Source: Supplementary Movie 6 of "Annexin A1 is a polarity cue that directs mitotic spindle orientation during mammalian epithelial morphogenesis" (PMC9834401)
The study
The authors work with MCF-10A cells, a non-transformed human mammary epithelial line, and with 3D cultures of primary mammary cells. They ask whether Annexin A1 (ANXA1), a membrane-associated protein, has any role in cell division, by lowering its level with RNA interference and comparing with control cells.

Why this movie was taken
It belongs to a live-imaging set on the mitotic spindle and chromosomes. The cells here were transfected with an siRNA against ANXA1 (si-ANXA1#1) for 72 h; control siRNA cells are in a separate movie. Microtubules are labelled with SiR-tubulin (green) and DNA with Hoechst 33342 (magenta). Single panel; each frame is a maximum intensity projection of 40 planes 0.6 µm apart, taken on a DeltaVision widefield microscope with a 60x objective and deconvolved. One frame every 2.5 min; the printed clock runs from 0.0 to 75.0 min. Scale bar 5 µm.

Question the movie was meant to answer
How do the microtubules and the DNA behave over time in a dividing cell treated with ANXA1 siRNA?

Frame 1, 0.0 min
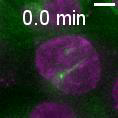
This is an MCF-10A mammary epithelial cell approaching mitosis after 72 h of siRNA against ANXA1. Normally, the duplicated centrosomes separate and nucleate more microtubules while the chromatin condenses. Once the nuclear envelope breaks down, microtubules capture kinetochores, build a bipolar spindle and align the chromosomes at the metaphase plate, and the checkpoint holds back anaphase until all are attached. Astral microtubules reach the cortex, where dynein-based pulling positions the spindle. ANXA1 binds membranes, so a cortical role is plausible; the movie asks whether spindle assembly, positioning or chromosome segregation changes when it is depleted.

For now the nucleus is still whole, most likely in late G2 or early prophase: Hoechst fills a smooth-edged body about 15 µm across, mottled but without distinct chromosomes, and no spindle has formed. SiR-tubulin concentrates at one focus in a nuclear notch, probably a centrosome or a still-unseparated pair. From it a microtubule bundle follows what looks like a fold in the nucleus; in other cells, dynein and microtubules can indent the envelope before breakdown. A fainter tubulin patch across the nucleus could be the second centrosome, but the projection cannot show whether it lies above or below. Nothing yet can be attributed to ANXA1 loss.

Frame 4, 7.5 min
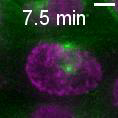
The cell has moved through early prophase, and its nuclear envelope is most likely still whole. The fainter tubulin patch seen earlier has become a second compact focus, so the centrosomes were most likely already separated. Both now carry small asters, as expected when mitotic kinases recruit more γ-tubulin to centrosomes. The notch centrosome moved over the nucleus within 2.5 min, and the bundle along the fold was gone by 5 min, consistent with the interphase array being dismantled. The projected gap between the asters went from about 6 µm to 4 and back to 5.5 µm; with depth collapsed, this may be rotation about the nucleus rather than approach and separation.

By 7.5 min the chromatin is coarser and partly thread-like, but it keeps a continuous, smooth outline, and SiR-tubulin over the nucleus away from the asters stays at about a quarter of the level outside. Both fit a closed envelope, although no envelope marker is present. The outline is indented beside one aster, which dynein pulling on the envelope could cause. A faint tubulin haze between the asters overlies chromatin, so it is probably astral microtubules running along the nuclear surface. So far this progression looks ordinary for ANXA1-depleted prophase.

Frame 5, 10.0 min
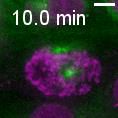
The chromosomes are now condensing into separate bodies, so the cell is in late prophase with envelope breakdown probably imminent. The DNA outline was smooth at 7.5 min but is now ragged, with short threads and clumps standing apart and gaps opening at one end of the nucleus. Condensin-driven compaction could detach chromatin from the envelope and produce this without rupture. SiR-tubulin over the nucleus away from the asters is still far below the level outside, which favours an envelope that has not yet opened, though nothing marks it directly.

Both asters remain strong and broader, probably through continued centrosome maturation. One spreads along a flattened stretch of the nuclear edge after shifting about 2 µm; the other sits in a DNA-poor pocket, in projection over or under the nucleus. Their projected gap stays near 5.5–6 µm, and no spindle joins them. Nothing yet looks abnormal for an ANXA1-depleted cell.

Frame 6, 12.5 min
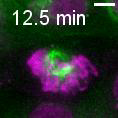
The cell has entered prometaphase, and its nuclear envelope has almost certainly broken down within these 2.5 min. The nuclear outline has collapsed into an irregular horseshoe of chromatin open on one side. Hoechst is more concentrated there while neighbouring nuclei look unchanged, which fits chromosomes being gathered and compacted.

Both asters have grown from compact foci into curved microtubule arrays, about 4–5 µm apart in projection. Fibres from the aster at the open side run along the inner face of the chromatin toward the other, whose tubulin overlaps DNA. This is probably a nascent spindle capturing chromosomes, although kinetochore attachments cannot be seen. In other human cells, early prometaphase chromosomes often form a ring around the young spindle, exposing kinetochores to many microtubules; this horseshoe may be one seen obliquely. One thin chromatin strand still trails outward, perhaps an uncongressed chromosome. The disorder is normal for this stage and says nothing yet about ANXA1 loss.

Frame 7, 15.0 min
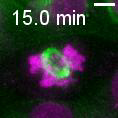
The two asters have joined into a bipolar spindle within 2.5 min. SiR-tubulin now marks two broad poles about 6 µm apart, up from 4–5 µm, linked by curved microtubule bundles along both sides of a tubulin-poor middle. Kinesin-5 sliding antiparallel microtubules apart probably drives this lengthening, with growing kinetochore fibres contributing, though a tilt of the axis into the projection plane could also increase the apparent gap.

The chromosomes have regrouped into clumps on both flanks of the spindle, and the total DNA spread has shrunk from about 17 to 14 µm. The open horseshoe has been replaced by this flanking arrangement, and the trailing strand is no longer visible, so it was probably gathered in. The DNA-poor centre supports my idea of a chromosome ring around the young spindle. There is no metaphase plate yet: some clumps still lie beside the poles, as expected in prometaphase. ANXA1 depletion has not prevented bipolarity here; alignment remains to be tested.

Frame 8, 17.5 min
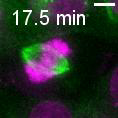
The spindle has elongated and swung while chromosomes gather across its middle, so the cell is in mid to late prometaphase. In 2.5 min the projected pole-to-pole distance grew from about 6 to 10 µm and the axis turned by roughly 30°. One pole moved about 5 µm and the other only 1–2 µm. Kinesin-5 sliding and kinetochore-fibre growth probably contribute, but so large a jump may also mean that a tilted spindle is levelling into the image plane. Dynein pulling on astral microtubules could drive the swing, though neither the asters nor the cortex is resolved here.

Chromatin now crosses the formerly DNA-poor centre, linking two dense masses in a band oblique to the axis. Either chromosomes are congressing, perhaps helped by CENP-E and chromokinesins, or the ring I inferred is now seen edge-on. Each mass still reaches toward one pole, so there is no tight plate yet. Rotation at this stage is common in other cells, so it cannot yet be blamed on ANXA1 loss.

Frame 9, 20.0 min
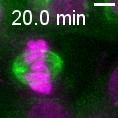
Most chromosomes have now congressed to the spindle equator, so the cell is in late prometaphase, nearly metaphase. The two dense chromatin masses and the faint bridge between them have become one band about 13 µm long, roughly perpendicular to the pole-to-pole axis. Opposing pulls from kinetochore fibres, aided by chromokinesins, probably centre the chromosomes this way. The band is still about 4–5 µm thick and uneven, and patches bulge toward one pole, so alignment is probably incomplete.

The projected pole separation stays near 10 µm, so the rapid lengthening has paused, but the axis turned by another 30° or so and the spindle shifted about 2 µm. Because the chromatin turned the same way, part of its new arrangement may be rotation bringing the plate edge-on. Dynein pulling from the cortex could drive this swing. The poles are broad caps, although projection can widen them. ANXA1 depletion has not blocked congression here; whether the spindle settles remains open.

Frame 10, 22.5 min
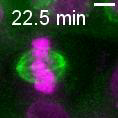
The chromosomes are being pressed into a tighter plate, bringing the cell to the edge of metaphase. The chromatin band is still about 13 µm long, but it has thinned from roughly 5 to 4 µm, and the patches that bulged poleward at 20.0 min have been drawn in. Balanced kinetochore-fibre tension and chromokinesins probably do this, with Kif18A damping chromosome oscillations. The plate remains kinked: one half sits about 1 µm nearer one pole, so either some chromosomes are still off the equator or a bent plate is seen in projection.

The spindle poles have sharpened from broad caps toward pointed tips, probably as dynein–NuMA and kinesin-14 (HSET) gather microtubule minus ends, though a small tilt could contribute. Pole separation stays near 10–11 µm. Spindle and plate shifted together by about 1 µm, with only a few degrees of turn, so the earlier swing has nearly stopped for now. ANXA1 depletion has not prevented pole focusing here; whether this orientation holds is the next test.

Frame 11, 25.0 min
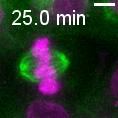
The cell is holding a bipolar spindle at the edge of metaphase while its chromosomes continue to shift within the plate. The plate has not tightened further: its narrow waist stays near 3 µm and its average thickness near 4 µm, while a bulge toward one pole beside the waist has been drawn back to the equator. The lower half is still knobbly, with one stretch about 5 µm thick, so alignment is not clearly complete. Anaphase has not begun, consistent with an active checkpoint, although attachment is not reported here.

Curved SiR-tubulin bundles now stand out more clearly, one running from a pole to the plate's edge. These probably include kinetochore fibres being stabilised under tension. Pole separation is steady at about 11 µm and the axis has barely turned, but both poles have drifted a little under 1 µm in the same direction. Unequal cortical dynein pull could do this, as could whole-cell movement. The swing remains halted, but the spindle is not quite stationary; this small drift cannot be ascribed to ANXA1 loss.

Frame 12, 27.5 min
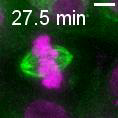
The cell is still before anaphase, and its chromosomes have loosened from the alignment seen at 25.0 min. Part of the plate's narrow waist has widened from about 3 to 5 µm, and a knob of chromatin now projects from the upper half toward one pole, near the end of a curved SiR-tubulin bundle. One or more chromosomes may be swinging poleward as their kinetochore fibres shorten, or the plate may have tilted slightly. Chromosome oscillation is normal before anaphase, so one such excursion is not evidence of an ANXA1 defect. The thinning at 22.5 min was therefore not stable alignment.

The spindle itself looks well built: its poles are more pointed, consistent with continued dynein-NuMA focusing. Pole separation has risen slightly, from about 10.5 to 11.5 µm, because one pole moved outward while the other barely shifted. Spindle and plate turned together by only a few degrees, so the large swing has not resumed. The plate has not split into sister sets, fitting a checkpoint that is still unsatisfied, though attachment is not reported here.

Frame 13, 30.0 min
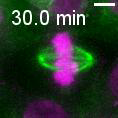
The cell has moved its whole spindle, chromosomes included, about 4-5 µm along the spindle's own axis in 2.5 min, by far the largest shift since bipolarity. Neighbouring nuclei stayed put, so this is not field drift. Both poles moved nearly equally, keeping their spacing at about 12-12.5 µm, and the axis turned only about 10°. An imbalance of cortical dynein pulling on astral microtubules could cause this. The spindle has entered a tubulin-poor area that probably belongs to this cell, favouring movement inside it over whole-cell displacement, but the cortex is unlabelled.

The chromatin knob seen at 27.5 min has rejoined the plate, while another now protrudes from the lower half beside a SiR-tubulin bundle. This fits continuing oscillation or incomplete alignment. The plate now stands almost perpendicular to the axis, still unsplit. The quiet spell at 22.5-27.5 min was therefore not stable positioning; unstable anchoring after ANXA1 loss is possible but needs the control comparison.

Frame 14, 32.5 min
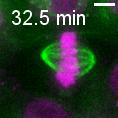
The spindle has nearly stopped after its 4-5 µm jump, and the chromosomes have aligned more tightly, so the cell looks close to or at metaphase. The poles moved only about 1 µm and stay roughly 12 µm apart, with a turn of a few degrees. The spindle has not sprung back, so cortical pulling forces may be near balance here for now.

The upper half of the plate has straightened and thinned from about 4.5 to 4 µm, and the plate now sits nearer midway between the poles. The knob on the lower half has largely merged into a broader, still uneven region, consistent with chromosome oscillation rather than lasting misalignment. Finer SiR-tubulin bundles now run from the poles to the plate, probably kinetochore fibres. One pole remains compact while the other has broadened into an arc, perhaps from slight tilt or looser focusing. Sister sets have not separated, and nothing here clearly reflects ANXA1 loss.

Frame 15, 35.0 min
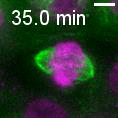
The cell has probably just entered anaphase, because its chromatin has spread along the spindle axis while the spindle lengthened. In 2.5 min the chromatin's extent along the axis grew from about 5.5 to 8 µm, the upper half widening most, from 4 to 7–8 µm. It narrowed across the axis from about 13 to 10.5 µm, and its middle dimmed and mixed with tubulin. Total Hoechst signal hardly changed, so the chromatin is being redistributed. Separase cutting cohesin, with kinetochore fibres then drawing sisters apart, would do this.

A disc-shaped plate rolled partly face-on would also look broader and dimmer, but tilt alone should bring the poles closer in projection, and their spacing instead grew from about 12 to 13.5 µm. No two clean sister sets are visible, so onset is still an inference.

One pole moved about 2.5 µm and the other about 1.7 µm, turning the axis by only about 6°. Some of this is the lengthening itself; unequal cortical dynein pull could add the rest. The spindle is therefore still moving slightly as the checkpoint is released, which alone does not point to ANXA1 loss.

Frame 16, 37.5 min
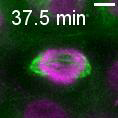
The cell is now most likely in anaphase: chromatin is spreading toward both poles, leaving a DNA-poor centre crossed by tubulin fibres along the axis. The chromatin's length along the axis grew from about 8 to 11 µm while pole spacing stayed near 13.5 µm, so its edges are closer to the poles. That fits anaphase A, in which kinetochore fibres shorten, and supports onset at 35.0 min rather than a tilted plate. The crossing fibres are probably interpolar bundles, the start of a central spindle.

Separation is not clean. Chromatin still connects the two sides along both flanks, heavily along the lower one, forming an oval ring; even at its weakest level across the axis, Hoechst is nearly as strong as in the masses. Trailing arms of peripheral chromosomes overlapping in projection could explain this, as could lagging chromosomes or bridges. The spindle also turned by about another 11°, so anaphase began without a settled axis. Whether the flanks clear will test for a segregation defect; the control must show whether ANXA1 loss matters.

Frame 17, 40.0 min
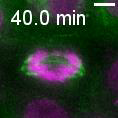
Anaphase is now clear on one side of the spindle, which supports the onset I proposed at 35.0 min. Along the upper flank the sister masses have drawn apart, leaving a gap of about 5-6 µm crossed by fine SiR-tubulin fibres, probably the interpolar bundles that PRC1 and KIF4A organise into a central spindle. The chromatin's length along the axis rose from about 11 to 12.5 µm while pole spacing changed little (about 13.5 to 14 µm), and polar tubulin shrank to small caps. This fits anaphase A, with kinetochore fibres shortening, and only slight anaphase B so far.

The lower flank has not cleared: a thick chromatin band still joins both sets into a U, and a faint DNA strand spans the upper gap. Long trailing arms overlapping in projection remain possible, but 5 min after onset lagging chromosomes or chromatin bridges are more plausible; in a control-siRNA cell filmed the same way, the sister sets had fully parted 2.5 min after the first anaphase frame. The whole spindle also slid about 2 µm along its axis while neighbouring nuclei stayed put, so positioning remains unsettled during anaphase. One control cell cannot tie either feature to ANXA1 loss.

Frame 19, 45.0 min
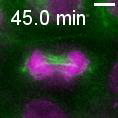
The cell is in mid anaphase and is building a central spindle, but its sister chromosome sets are still joined by chromatin 10 min after onset. At 42.5 min a thick band along the lower flank was almost as bright as the masses themselves. By 45.0 min it has thinned and begun to part, yet Hoechst across the weakest point is still about 60-65% of that in the masses, so this is a broad bridge rather than haze. Chromatin bridges or lagging chromatids now explain the delay better than long arms, although arms overlapping in projection are not excluded. In the control-siRNA cell the sets were more than 6 µm apart, edge to edge, 2.5 min after anaphase was first visible. Unresolved catenation or wrongly attached kinetochores could hold sisters together; neither is labelled.

The chromatin's outer edges spread from about 12.5 to 14.5 µm and the poles from about 14-15 to 15.5-16 µm, so spindle lengthening now probably contributes alongside kinetochore-fibre shortening. Between the masses, SiR-tubulin strengthened sharply in the last 2.5 min as polar tubulin faded; falling Cdk1 activity probably lets PRC1 and KIF4A bundle interpolar microtubules. The axis hardly turned, so the spindle has quietened. ANXA1 depletion has not prevented central spindle assembly here.

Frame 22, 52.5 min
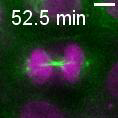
The cell has gone through late anaphase into telophase, and cytokinesis is probably well under way. By 47.5 min the loose central spindle, 2-3 µm across, had gathered into a dense SiR-tubulin bundle, and it is now about 1 µm thick, resembling an early midbody. A RhoA-driven actomyosin furrow squeezing PRC1- and centralspindlin-bundled microtubules would do this, although no membrane or furrow is labelled. The bundle lies roughly midway between the sister masses.

The sister masses became two distinct bodies only at 47.5 min, about 12.5 min after anaphase onset, and their centres are just 7.5-8 µm apart. Along the lower flank they remain about 1 µm apart, and Hoechst there is still around half as bright as in the masses. Blur from two such close bodies could account for much of that, so a remaining bridge is neither shown nor excluded. In the control-siRNA cell the sister centres reached about 20 µm over a similar time. The masses have also broadened across the axis from about 7 µm to 8-9 µm, with smoother outlines and dimmer Hoechst, which suggests decondensation and nuclear reassembly.

Pole spacing peaked near 16.5 µm and has slipped back to about 14.5 µm, so anaphase B has ended early and at a short length. Daughter respreading or tilt could explain the shortening; linking this to ANXA1 loss needs more cells.

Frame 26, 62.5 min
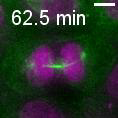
The cell is in telophase, its daughters rebuilding nuclei while the central spindle matures toward a midbody. The SiR-tubulin bundle has tightened slightly, from about 1 to 0.8 µm, and stays midway between the nuclei. It tilted by roughly 10-15° at 55.0-57.5 min and then levelled, so it is still being gently jostled. The bright core probably holds overlapping, PRC1-bundled microtubules compacted by the furrow, but abscission has not visibly begun.

The chromatin masses have grown by about a fifth in projected area without gaining Hoechst signal, as expected if nuclear import and decondensation swell them. Their centres have not moved apart again, staying near 7.5 µm, so swelling narrows the upper gap from about 3 to 2 µm while the lower parts stay only about 1 µm apart. The sisters look lobed near the tubulin fibres, perhaps because envelope and chromatin are reforming around remaining microtubules.

Polar tubulin foci are now about 12.5 µm apart; one shifted 2 µm around its nucleus, suggesting centrosome repositioning in a daughter. No discrete DNA thread is resolved, but nuclei this close would hide one. Such poorly separated daughters are unlike the control-siRNA cell, whose sisters sat about 20 µm apart, so this telophase is not clearly ordinary; crowding, a division axis tilted in depth or earlier chromatin bridges could each contribute.

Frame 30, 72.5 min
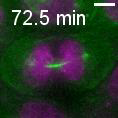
The daughters are in late telophase, still joined by an intact midbody-like microtubule bundle while they rebuild interphase organisation. The dense SiR-tubulin core stays about 3.5-4 µm long between the nuclei, but its thin flanking fibres have shortened, taking the total down by about 1 µm, probably as leftover spindle microtubules depolymerise outside the stabilised overlap. The bundle tilted by 10-15° at 67.5 min and has since partly levelled, so the daughters still tug on it. It has not been cut; in other human cells, ESCRT-III-driven abscission often comes an hour or more after furrowing, and chromatin caught in the bridge delays it further [PMC8699595].

Hoechst is somewhat dimmer and more even, and one nucleus looks less lobed, consistent with decondensation, though swelling has slowed. One polar focus now sits slightly off its nucleus; the other remains diffuse. Faint tubulin outlining the daughters' periphery suggests the interphase array is returning. The nuclei lie so close that Hoechst between them is about half as bright as within them. No discrete bridge can be picked out, but a lasting one cannot be ruled out; ANXA1 depletion has not blocked mitotic exit here.

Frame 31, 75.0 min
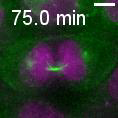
The daughters stay in late telophase, still joined by an uncut midbody-like bundle as the movie ends. The SiR-tubulin core is little changed at 3-3.5 µm, but the whole bundle has shortened slightly, to about 5 µm, and slipped sideways by a little under 1 µm. Fine fibres at both ends now bend the same way, so it is probably being jostled as the daughters adjust shape while leftover microtubules are lost. The polar foci barely changed and the nuclei remain closely apposed; abscission lies outside this recording.

Overall, this ANXA1-depleted cell built a bipolar spindle and formed a midbody-like bridge, taking about 20-25 min from probable envelope breakdown to anaphase. Its most notable feature is poor sister separation: chromatin joined the two sets for about 10 min after onset, and their centres never came to lie more than about 8 µm apart. Chromatin bridges or lagging chromatids fit this best. The spindle also jumped 4-5 µm at 30 min and was short, about 11-12 µm before anaphase against 13.5-16.5 µm in the control-siRNA cell. Turns of 8-15° between frames occur in that control metaphase too, so turning alone is not distinctive. Single cells cannot show that ANXA1 loss is the cause.

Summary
Mitosis works by condensing the chromosomes, attaching them to a bipolar microtubule spindle, aligning them, and then pulling the sister sets apart while cortical motors position the spindle. This ANXA1-siRNA cell began in late G2 or early prophase, with an intact folded nucleus and a bright centrosomal focus in its notch (0 min). Two asters were present by 7.5 min, and the chromatin outline collapsed at 12.5 min, probably marking envelope breakdown. A bipolar spindle formed by 15 min, lengthened and turned at 17.5–20 min, and gathered the chromosomes into an uneven band.

The plate thinned by 22.5 min, loosened at 27.5 min, and the whole spindle jumped 4–5 µm along its axis at 30 min. Anaphase probably began at 35 min. One flank parted by 40 min, but chromatin still joined the two sets along the other at 45 min, and two distinct masses were seen only from 47.5 min. Interpolar microtubules compacted into a midbody-like bundle (47.5–52.5 min) while the closely apposed daughter nuclei swelled and decondensed. The bundle was still uncut at 75 min.

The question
The movie answers the descriptive question clearly: microtubules formed a bipolar spindle and then a midbody-like bundle, but the DNA separated late and poorly. Chromatin persisted between the sister sets for about 10 min after onset, most simply explained by chromatin bridges or lagging chromatids in anaphase. In the control-siRNA cell filmed the same way, the sets parted cleanly within 2.5 min of the first anaphase frame. From 47.5 min the nuclei are too close for a remaining bridge to be shown or excluded.

Other differences from that control are a shorter spindle before anaphase (about 11–12 against 13.5–16.5 µm), sister centres that reached 8 rather than about 20 µm apart, and the single 4–5 µm jump. Metaphase turning was similar in both, and envelope breakdown to anaphase took about 20–25 min here against 25–30 min, so there was no prolonged arrest.

Whether ANXA1 loss causes these features is answered only partly. This is one cell against one matched control, knockdown is not shown here, a spindle tilted in depth would look short, and neither cortex nor kinetochores are labelled. In other work on MCF-10A cells, depleting S100A11, an ANXA1 partner, also misoriented spindles and impaired chromosome segregation, which makes a link plausible [PMC10729819].

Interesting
1. Anaphase chromatin formed a ring, then a U (37.5–42.5 min), and a broad link remained at 45 min. Unresolved catenation, merotelic attachments or overlapping arms could do this. I have high confidence in the delay, moderate confidence in true bridges and low confidence in the cause. Unprojected stacks with CENP-A, kinetochore-fibre and PICH labels would separate these explanations.

2. The sister centres reached only about 8 µm apart and slipped back to 7.5 µm, while polar tubulin foci fell from about 16.5 to 12.5–13 µm apart (47.5–62.5 min). Weak anaphase B, tethering by chromatin, crowding, a tilted axis or centrosome movement around the nuclei could explain this. The projected shortening is clear; its meaning is uncertain. Tracking centrin and membrane in 3D, in control and depleted cells, would test it.

3. The spindle jumped along its own axis without changing length much (27.5–30 min) and did not spring back; neither control pole moved more than about 3 µm in one interval. Cortical dynein pull may have been briefly unequal. The movement is certain; the cause is a guess. Imaging NuMA/LGN, dynein and membrane together, with astral-microtubule ablation, would test it.

